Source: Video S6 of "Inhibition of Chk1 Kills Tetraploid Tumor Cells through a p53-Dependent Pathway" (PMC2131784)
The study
The authors use human colon carcinoma cell lines (HCT116 and RKO) and tetraploid clones derived from them, which carry twice the chromosome content of their diploid precursors. They reduce or inhibit Chk1, a cell cycle checkpoint kinase, and compare how diploid and tetraploid cells divide and survive.

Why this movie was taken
It is one of a set of live recordings of tetraploid RKO cells transfected with a small interfering RNA that depletes Chk1; cells were monitored 48 h after transfection. The cells stably express histone H2B-GFP (green), which marks chromosomes and chromatin; cell outlines and the spindle are not labelled. Cells were kept at 37°C with 5% CO2 and observed at intervals on a laser-scanning confocal microscope. Single panel, 84 frames, several cells in view; the cell of interest is not marked. Frame interval and scale are not given.

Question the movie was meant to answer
How do the chromosomes of a tetraploid cell lacking Chk1 behave during mitosis, and what nuclei are present afterwards?

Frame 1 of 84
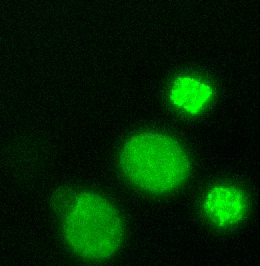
These RKO colon carcinoma cells are tetraploid and depleted of Chk1, and at this moment they are split between interphase and what looks like early mitosis. H2B-GFP is built into nucleosomes, so it reports how chromatin is packed. Two cells have large nuclei with smooth, moderate signal, meaning decondensed interphase chromatin inside an intact envelope. A dimmer lobe beside the lower one could be a micronucleus, a bleb or a neighbouring nucleus out of focus.

The other two cells hold much brighter, compact chromatin. In one, coarse strands and clumps suggest condensed chromosomes in prometaphase. In the other, a dense, blocky mass suggests chromosomes gathering near a spindle, though the spindle is unlabelled and no plate is clear. Chromatin compacted by cell death is less likely given the strand-like texture, but one frame cannot exclude it.

Normally, Chk1 restrains mitotic entry when DNA is unreplicated or damaged, and other work also links it to spindle checkpoint signalling. A tetraploid cell must attach twice the usual chromosomes and may carry extra centrosomes, which can build multipolar spindles. The experiment asks whether, without Chk1, such cells still align and separate their chromosomes evenly, and what nuclei they form afterwards.

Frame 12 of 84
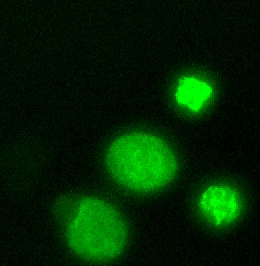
The central cell is still in interphase: its H2B-GFP signal keeps the same fine texture and the nucleus keeps its size and smooth outline, so there is no sign yet that chromosomes are condensing. The nucleus slides away from the two compact cells, probably as the cell moves. The lower nucleus also stays in interphase, and its dim lobe persists.

The blocky chromatin mass tightens slightly and loses internal detail, but forms no plate and does not separate. The strand-like mass keeps almost the same pattern, including one fixed protrusion. Chromosomes in an active prometaphase usually jostle and congress, so this stillness weakens my earlier reading: these cells may be arrested in mitosis or dying with compacted chromatin. Without the frame interval, a short elapsed time remains possible.

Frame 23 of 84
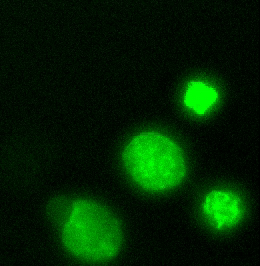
The central cell is now entering mitosis. Its nucleus changes little at first, then in the last few frames it shrinks slightly, rounds and brightens, while its even H2B-GFP signal takes on a mottled texture. That fits prophase, in which condensin and Cdk1-cyclin B activity compact chromatin into chromosomes. The smooth outline suggests the envelope is still intact. The lower nucleus shows no such change over the same frames, so a general focus shift is an unlikely cause. The nucleus also shifts and turns toward the compact cells, reversing its earlier slide. Probably the cell is starting to round up, though its outline is unlabelled. Chk1 loss would be expected to ease mitotic entry, but this cell alone cannot show that.

The two compact masses neither align nor divide. The strand-like one keeps its clumps and protrusion, so death or prolonged arrest gains weight over normal mitosis. The lower cell stays in interphase, and its dim lobe moves with the nucleus, favouring a physical link or a shared cell.

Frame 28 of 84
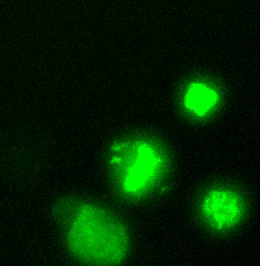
The central cell has entered mitosis and gathered most of its chromosomes onto a metaphase-like plate, but several remain outside it. Its chromatin first resolves into the coarse threads of late prophase within a still-smooth nuclear outline. One frame later that outline is gone, so the envelope has presumably broken down, and the chromosomes form an irregular, roughly three-cornered mass. This then narrows into a bar with H2B-GFP clumps on both sides. Such a bar implies a largely bipolar spindle, with the outlying chromosomes probably near the poles, unattached or attached to only one. The three-cornered stage could reflect transient extra poles. By the end the bar has tilted, and one outlier has vanished beside a new bump on the plate, so it may have joined or left focus. An intact spindle checkpoint should delay anaphase while the others remain unattached.

This cell also provides a clock: the two compact masses barely change while it goes from prophase to plate, making ordinary prometaphase unlikely for them.

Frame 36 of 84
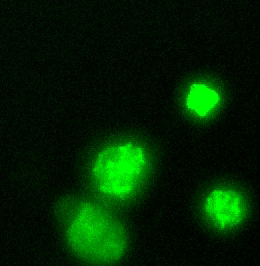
The central cell stays in mitosis without visible anaphase, and its chromosome plate bends sharply into two arms, which suggests that the spindle has more than two poles. At first the plate straightens into a compact bar, while H2B-GFP fragments outside it dwindle, nearly disappear and return on both sides. Some chromosomes therefore probably remain unaligned, and losing sight of one does not prove it joined the plate, as I suggested earlier. An intact spindle checkpoint would hold anaphase while they do, but the movie does not test that.

The plate is then angled for two frames before it appears as a broad, clumpy disc. Turning a flat plate cannot make it look bent, so the two arms more likely formed between three or more poles, as the three-cornered mass hinted; a buckled bipolar plate is possible. The disc is about as wide as the bar was long, so the spindle has probably also rotated and now shows the plate nearly face-on. The coarse, still-condensed texture argues against mitotic exit.

The two compact masses and the lower interphase nucleus barely change.

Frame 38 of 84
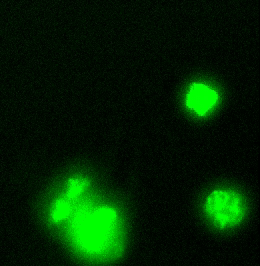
The central cell has entered anaphase and pulled its chromosomes into three groups rather than two, which implies a spindle with at least three active poles. Within one frame the broad disc gives way to a large, dense H2B-GFP mass and two smaller ones, one with a hollow centre. The shares look unequal, although tilt, focus and overlap affect apparent size. Extra centrosomes, common after tetraploidization, could supply the extra poles, but centrosomes are unlabelled. Anaphase comes about 11 frames after the nuclear outline was lost and only a few frames after unaligned fragments were last visible. That does not prove Chk1 loss overrode the spindle checkpoint, because multipolar mitoses in other cancer cells can enter anaphase with checkpoint protein still on centromeres [PMC2289843].

The earlier three-cornered mass and the angled plate therefore probably reflected multipolar organization.

One frame later, three masses lie over and beside the lower interphase nucleus, whose rim still shows around the brightest. The dividing cell probably shifted and turned, but matching individual masses across this jump is uncertain. They remain compact, and whether cytokinesis follows is not yet visible.

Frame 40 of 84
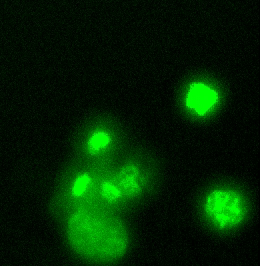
The dividing cell has moved its chromosomes further apart, into three compact groups with a dimmer, lobed body beside one of them. This supports a multipolar anaphase, now probably at late anaphase or telophase. A large two-pointed H2B-GFP mass comes first, with another near the interphase nucleus. One frame later three smaller masses stand clear of each other, so the large mass may have been overlapping groups rather than one big share.

The dim body has a creased, then ring-like texture. It could be a fourth group already decondensing, or a nucleus from another cell moving into view. Its visible detail makes blur alone an unlikely cause of its dimness. My count of three is therefore a minimum, and the apparent inequality of shares is less certain.

The lower interphase nucleus reappears smooth and intact, so the chromosomes merely overlay it. No cleavage can be judged without a membrane marker, and the two compact masses remain unchanged.

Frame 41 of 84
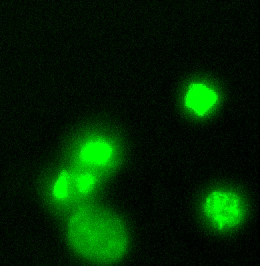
The dividing cell still holds three separate, compact chromosome groups, but their arrangement has changed sharply: one is now a large, dense oval, and the other two are smaller and lie close together beside the interphase nucleus. This again fits a multipolar division with unequal shares. The large group looks much bigger than any group one frame earlier without dimming, so decondensation alone does not explain it. Two groups may have come together or now overlap, or a tilted group may have turned its broad face toward us. Saturated H2B-GFP signal hides any internal boundary.

The dim, lobed body is no longer visible. It may have left focus or come to lie with the large group, so calling it a fourth group remains unsupported. One small group tapers to a point, possibly trailing chromosome arms, but no clear chromatin bridge is visible.

Faint haze spans all three groups without a distinct gap. It could be soluble H2B-GFP or out-of-focus light, so it does not settle whether cytokinesis has begun. The two compact cells remain unchanged.

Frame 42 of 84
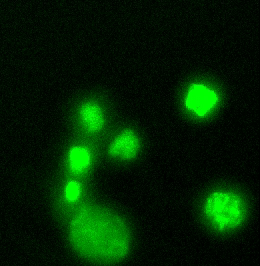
The dividing cell now shows four separate chromatin bodies, so its chromosomes have probably been split into at least four groups by a multipolar spindle. Two remain compact and intensely bright beside the interphase nucleus. Two others, farther away, are broader and dimmer, and one is notched and roughly triangular. This revives the fourth group I had set aside at frame 41, and suggests that the large oval there was overlapping groups rather than one large share.

The softer pair may be decondensing in telophase as new nuclei form. Groups sharing one cytoplasm usually decondense together, though, so the difference could instead reflect focal depth or orientation. A nucleus from a neighbouring cell is also still possible.

The triangular body stands a little apart from the other three, across a gap that is dimmer but still well above background. Glow from bright chromatin spreads into every gap here, so haze cannot tell whether cytoplasm is shared or partitioned, and cytokinesis remains unproven. The two compact cells do not change.

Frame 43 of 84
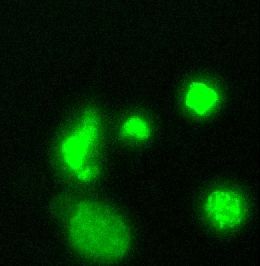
The dividing cell no longer shows four separate groups. Three of them now appear as one elongated, very bright mass with a dimmer tapering extension and a small clump at its lower end, while the notched group stays apart. The three may have drifted back together in a shared cytoplasm, as happens when cleavage between poles fails, or the rounded cell may have turned so that they overlap. The extension could also include chromatin stretched between groups, but no distinct bridge is resolved.

The notched group has become smaller, brighter and crescent-like, a shape typical of a late-anaphase or telophase chromosome set seen edge-on. This argues against my suggestion that it was decondensing at frame 42; orientation or focus better explains its dimness. It remains apart from the mass, but the gap still holds signal above background, so its isolation does not show that it has its own daughter cell.

The interphase nucleus keeps its dim lobe, now visible again, and the two compact cells do not change.

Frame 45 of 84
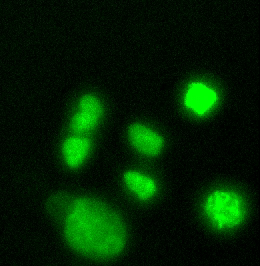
The dividing cell is leaving mitosis and rebuilding its chromatin into at least four separate nuclei. The large mass resolves into distinct bodies within one frame, then all of them become dimmer, smoother and mostly broader. Because this happens in every body while the compact neighbours stay bright, H2B-GFP is probably reporting decondensation in telophase or early G1, though flattening of the cell as it respreads may contribute. The envelopes are presumably re-forming, but they are unlabelled.

The merged mass at frame 43 was therefore probably overlapping groups, and the four groups at frame 42 now look real. Each holds roughly 23-28% of their combined H2B-GFP signal, and the total is close to that of the nucleus before mitosis, so all four probably come from this one cell in fairly similar shares. The uppermost nucleus is bilobed, so it may be one misshapen nucleus or two overlapping ones.

One body from the mass has joined the notched group, so the nuclei now form two pairs, and the gap between pairs darkens to background. This could mean two binucleate daughters, but cytokinesis remains unproven. Similar totals do not mean matching chromosomes: in other cancer cells, multipolar division allots them nearly at random [PMC2289843], so aneuploidy is very likely.

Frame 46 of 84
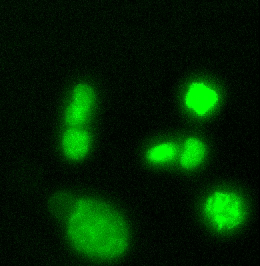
The dividing cell now looks more like two daughters, each holding at least two nuclei. The pair nearer the compact cells swings round and travels toward them as a unit, its nuclei drawing closer together. The other pair hardly moves, and the dark gap between pairs widens markedly. Nuclei moving together within each pair, but apart between pairs, is what daughters crawling apart after cytokinesis would do. A thin bridge or undivided cytoplasm could still join them, since membranes are unlabelled.

In the pair that stays behind, the nuclei remain soft, and the lower one has become rounder, consistent with continued nuclear re-formation. In the moving pair, one nucleus is smaller and much brighter than either was a frame ago. It probably turned edge-on or came into better focus, so brightness is a less reliable sign of decondensation than I implied at frame 45. Early re-compaction cannot be excluded from one frame. The uppermost nucleus remains bilobed.

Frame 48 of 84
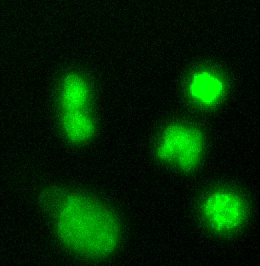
Each probable daughter is drawing its two nuclei together while its chromatin stays loose, as in early G1. In the daughter nearer the compact cells, a narrow cleft first separates the nuclei, then they appear as one broad, notched body. They are probably pressed together or overlapping. Nuclear fusion would require the envelopes to join, and the remaining notch gives no evidence of that. Microtubules and dynein can gather nuclei around centrosomes in a shared cytoplasm, but neither is labelled here.

The bright nucleus in this pair dims and softens over two frames, so the re-compaction I left open at frame 46 is unlikely. In the other daughter, the bilobed upper nucleus becomes a smoother oval touching the lower one, favouring one misshapen nucleus that is rounding or turning over two overlapping nuclei.

The pairs stay well apart, supporting two binucleate daughters, though cytokinesis remains unproven. The compact cells still do not progress.

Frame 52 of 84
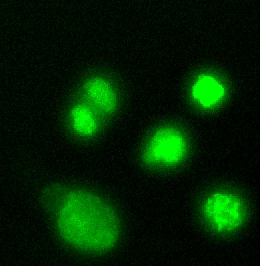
The two probable daughters remain in early interphase, but their nuclei are now behaving differently. In the daughter farther from the compact cells, the two nuclei pivot around each other as a pair and end as distinct smooth ovals with a cleft between them. This supports a binucleate cell and corrects my frame 48 view that both pairs were steadily drawing together. The smaller nucleus flares and then softens, which fits turning or a focus change better than re-condensation.

In the other daughter, the chromatin briefly stretches into a long body with a side spur, then gathers over three frames into a smaller, brighter mass with a dimmer lobe. Its total H2B-GFP signal hardly changes as it does so. The spur could be a nuclear lobe or an additional small nucleus. The cell may be rounding up and stacking its nuclei, but early pyknosis, the chromatin compaction of dying cells, is also possible; neither fragmentation nor blebbing is visible.

The compact cells and lower interphase nucleus barely change.

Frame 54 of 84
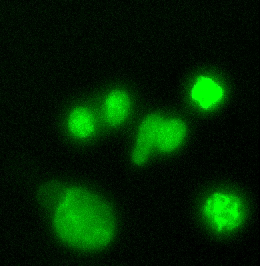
The daughter nearer the compact cells is spreading again, and its chromatin opens out instead of collapsing. Over two frames its bright mass dims and resolves into a rounded nucleus beside a longer, club-shaped one. Pyknotic chromatin does not normally loosen like this, so the early cell death I raised at frame 52 is now unlikely; the cell more probably rounded up briefly, stacking its nuclei, then flattened. The earlier spur is probably the narrow end of the club-shaped nucleus, which may be drawn out by cytoskeletal forces or misshapen since its assembly. The two bodies still touch, so one deeply lobed nucleus remains possible.

In the other daughter, the two smooth nuclei move apart as one shifts toward its sister cell. The faint signal between them is no more than glow from two close nuclei, so it does not show a shared cytoplasm, and late separation into two cells cannot be excluded without a membrane marker.

The compact cells still do not progress, and the lower nucleus only drifts slightly with its lobe.

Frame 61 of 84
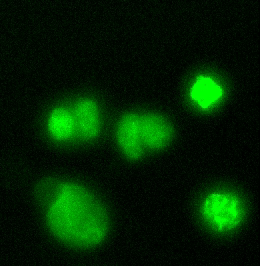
Each probable daughter now behaves as a binucleate early-interphase cell, with its two nuclei parting and coming back together as pairs. In the daughter nearer the compact cells, a gap opens between the club-shaped and rounded nuclei before they press together again. This argues against the single, deeply lobed nucleus I left open at frame 54. The club's narrow end swings round and then shortens into a broader, bean-like outline, so the nucleus is probably relaxing as it expands or as cytoskeletal pull changes, though rotation could contribute.

In the other daughter, the nuclei close the space between them, making the late separation I raised at frame 54 less likely. Midway, all four nuclei lie almost evenly spaced in a row, yet they regroup in the same pairs and the gap between daughters widens again. Such coordinated movement favours two separate cells, although membranes remain unlabelled.

All four nuclei stay smooth, without fragmentation. The compact cells still do not progress.

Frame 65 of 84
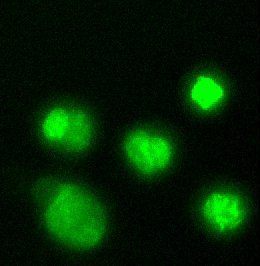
Each probable daughter keeps its two nuclei packed tightly together as the cells move further apart, which strengthens the case for two binucleate cells. In the daughter nearer the compact cells, the nuclei press into a heart-shaped body whose cleft almost disappears midway, then returns. They therefore probably touched or overlapped without fusing. By the end, a brighter H2B-GFP seam lies between them, as expected where two nuclei overlap in depth. The pair also covers less area and brightens modestly, probably because the cell is rounding and stacking its nuclei again; the chromatin stays smooth, with no sign of mitotic condensation or fragmentation.

In the other daughter, the dimmer nucleus swings around its partner and settles against it. The partner stays brighter throughout, so its chromatin may be more tightly packed, though focal depth could contribute and brightness alone cannot give its DNA content.

The compact cells and lower interphase nucleus do not progress.

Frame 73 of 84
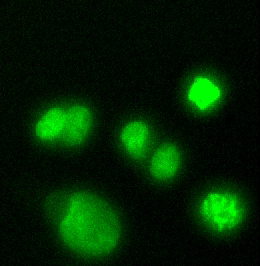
The daughter nearer the compact cells separates its two nuclei completely, showing that they had been pressed together rather than fused. The bright H2B-GFP seam first shrinks to a patch at one end of their contact, narrows to a line, then fades as the nuclei slide apart. In the last step a dark gap opens between two smooth ovals. A seam that disappears on parting is what overlapping nuclei would produce, and no chromatin bridge is visible between them. The cell has probably flattened again, reversing the rounding inferred at frame 65. Late cytokinesis between them is possible, but this pair has parted and rejoined before.

The other daughter keeps its nuclei side by side, with a clearer cleft and less difference in brightness, so the earlier contrast probably owed something to depth or orientation.

The lower interphase nucleus drifts with its dim lobe and still has a bright, flattened to indented border against it, as it has had since the first frame. The lobe is therefore probably a separate body pressing on the nucleus, perhaps a micronucleus. The compact cells still do not progress.

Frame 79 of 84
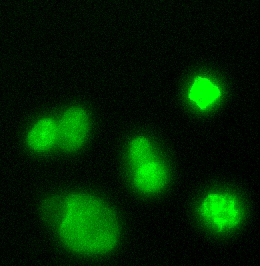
The daughter nearer the compact cells brings its two nuclei back together, making the late cytokinesis I left open at frame 73 unlikely. The nucleus on the side facing its sister first shrinks to a small, bright disc while its partner changes little. It then lengthens abruptly into a club that presses onto the partner, and H2B-GFP brightens where they meet, as expected from overlap in depth. Because the disc reopens within one frame, condensation or pyknosis is improbable. This is probably an elongated nucleus that tipped end-on, stacking its chromatin along the line of view, and then lay flat again. Microtubule motors or cell-shape changes could turn and gather nuclei in a shared cytoplasm, but neither is labelled.

The other daughter's nuclei stay paired, with a slightly wider cleft. All four nuclei remain smooth, supporting two living binucleate cells, though membranes are unseen. The lower interphase nucleus keeps its lobe and indented border, and the compact cells still do not progress.

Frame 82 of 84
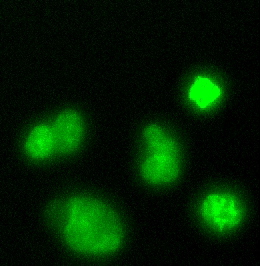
The daughter nearer the compact cells keeps two overlapping nuclei, but they are sliding partly off each other. The bright H2B-GFP zone covers much of the lower nucleus at first, then shrinks over three frames to a small patch at their border, while the lower nucleus dims and looks broader. That is expected as less chromatin lies stacked in depth; fusion would not restore a distinct border.

As the overlap shrinks, the club-shaped nucleus shows a broad body with a narrow end, so at frame 79 part of it probably lay over its partner, and it was not simply a slender rod. The narrow end could be a lasting lobe from misshapen assembly or a reversible deformation by cytoskeletal forces. A small third nucleus touching the body is less likely but not excluded.

This pair shifts toward the blocky compact cell while the other daughter's pair drifts the opposite way, its cleft slightly less distinct. Continued separation as pairs supports two binucleate cells. The compact cells do not progress.

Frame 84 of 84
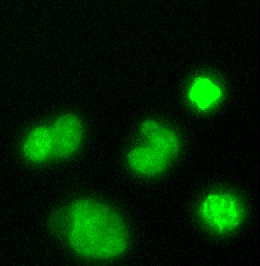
The daughter nearer the compact cells ends the movie with its two nuclei still touching but less stacked. Within one frame the lower nucleus swings toward the sister cell, a notch opens between it and the club-shaped nucleus, and the bright H2B-GFP overlap patch fades. In the last frame the pair folds slightly closer again, so this is more of the same pivoting within a probably shared cytoplasm.

As it turns, the narrow end of the club becomes a rounded knob with a slight constriction at its base. That shape makes a small third nucleus, perhaps built on stray chromosomes, somewhat more plausible than I allowed at frame 82, but the continuous signal still fits a lobe.

The other daughter's nuclei stay paired, and the compact cells never progress. Overall, one Chk1-depleted tetraploid cell underwent what was probably a multipolar anaphase and left at least four interphase nuclei, most likely in two binucleate daughters. Without an untreated control, this movie alone cannot assign that outcome to Chk1 loss.

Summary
H2B-GFP reports how these cells pack and divide their chromatin; times are frame numbers because the interval is unknown. One tetraploid RKO cell keeps a smooth interphase nucleus until about frame 20, condenses its chromatin by frames 23–25, loses its nuclear outline at frame 26 and by frame 28 has gathered most chromosomes on a plate, with several outside it. The plate bends into two arms at frames 34–35 and appears as a disc at 36, suggesting extra spindle poles and some rotation. At frame 37 the chromosomes split into at least three groups, implying three or more active poles; four bodies are distinguishable at frame 42. By frame 45 all have softened into interphase-like nuclei, presumably with re-formed envelopes. From frames 44–46 these nuclei travel as two pairs, repeatedly touching and parting within each pair until frame 84, as expected of two binucleate daughters. One neighbour stays in interphase, and two cells with compact chromatin never progress.

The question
Partly answered. The dividing cell's chromosomes form an imperfect, then angled plate (frames 28–35) and separate into more than two groups (frames 37–42), most likely on a multipolar spindle. About 11 frames pass from loss of the nuclear outline to anaphase, close to the roughly 12 in normally dividing Chk1-depleted cells of a companion recording, so no delay is evident if the intervals match. At least four nuclei follow, clearest at frames 45 and 57, probably two per daughter. Each holds roughly 23–28% of their combined H2B-GFP signal, and the total is close to the parent nucleus, so shares of chromatin were fairly similar. Which chromosomes each received is unknown; in other cancer cells multipolar division allots them nearly at random [PMC2289843], so aneuploidy is likely. A knob on one nucleus at frame 84 could be a fifth, small nucleus or a lobe. All four nuclei stay smooth, unlike the beaded, fragmenting daughters in a companion recording of cell death. Poles and membranes are unlabelled, leaving spindle geometry and cytokinesis inferred. One division without a control cannot show that Chk1 loss caused this outcome.

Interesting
1. The four nuclei regroup in the same pairs (frames 44–84). Chromosomes may have gone to several poles while only one cleavage furrow succeeded; in other colorectal cancer cells cytokinesis failed in about half of multipolar divisions [PMC2719800]. I am fairly confident of the pairing, less of the mechanism. Imaging centrin, tubulin and a membrane marker with H2B would test it, with control siRNA for comparison.

2. Two compact cells barely change while their neighbour completes mitosis (frames 1–84). They may be dead or in prolonged arrest; the stillness is clear and death seems likelier. Cyclin B1 and phospho-histone H3 staining, caspase-3 cleavage and membrane-permeability dyes would separate these fates.

3. The lower interphase nucleus keeps a dim neighbouring lobe, with a bright, flattened border against it from the first frame. This could be a micronucleus left by an earlier faulty division, a bleb or a nucleus out of focus; confidence is low. Z-stacks with lamin and DNA staining would distinguish them, and centromere probes would show whether it holds whole chromosomes.

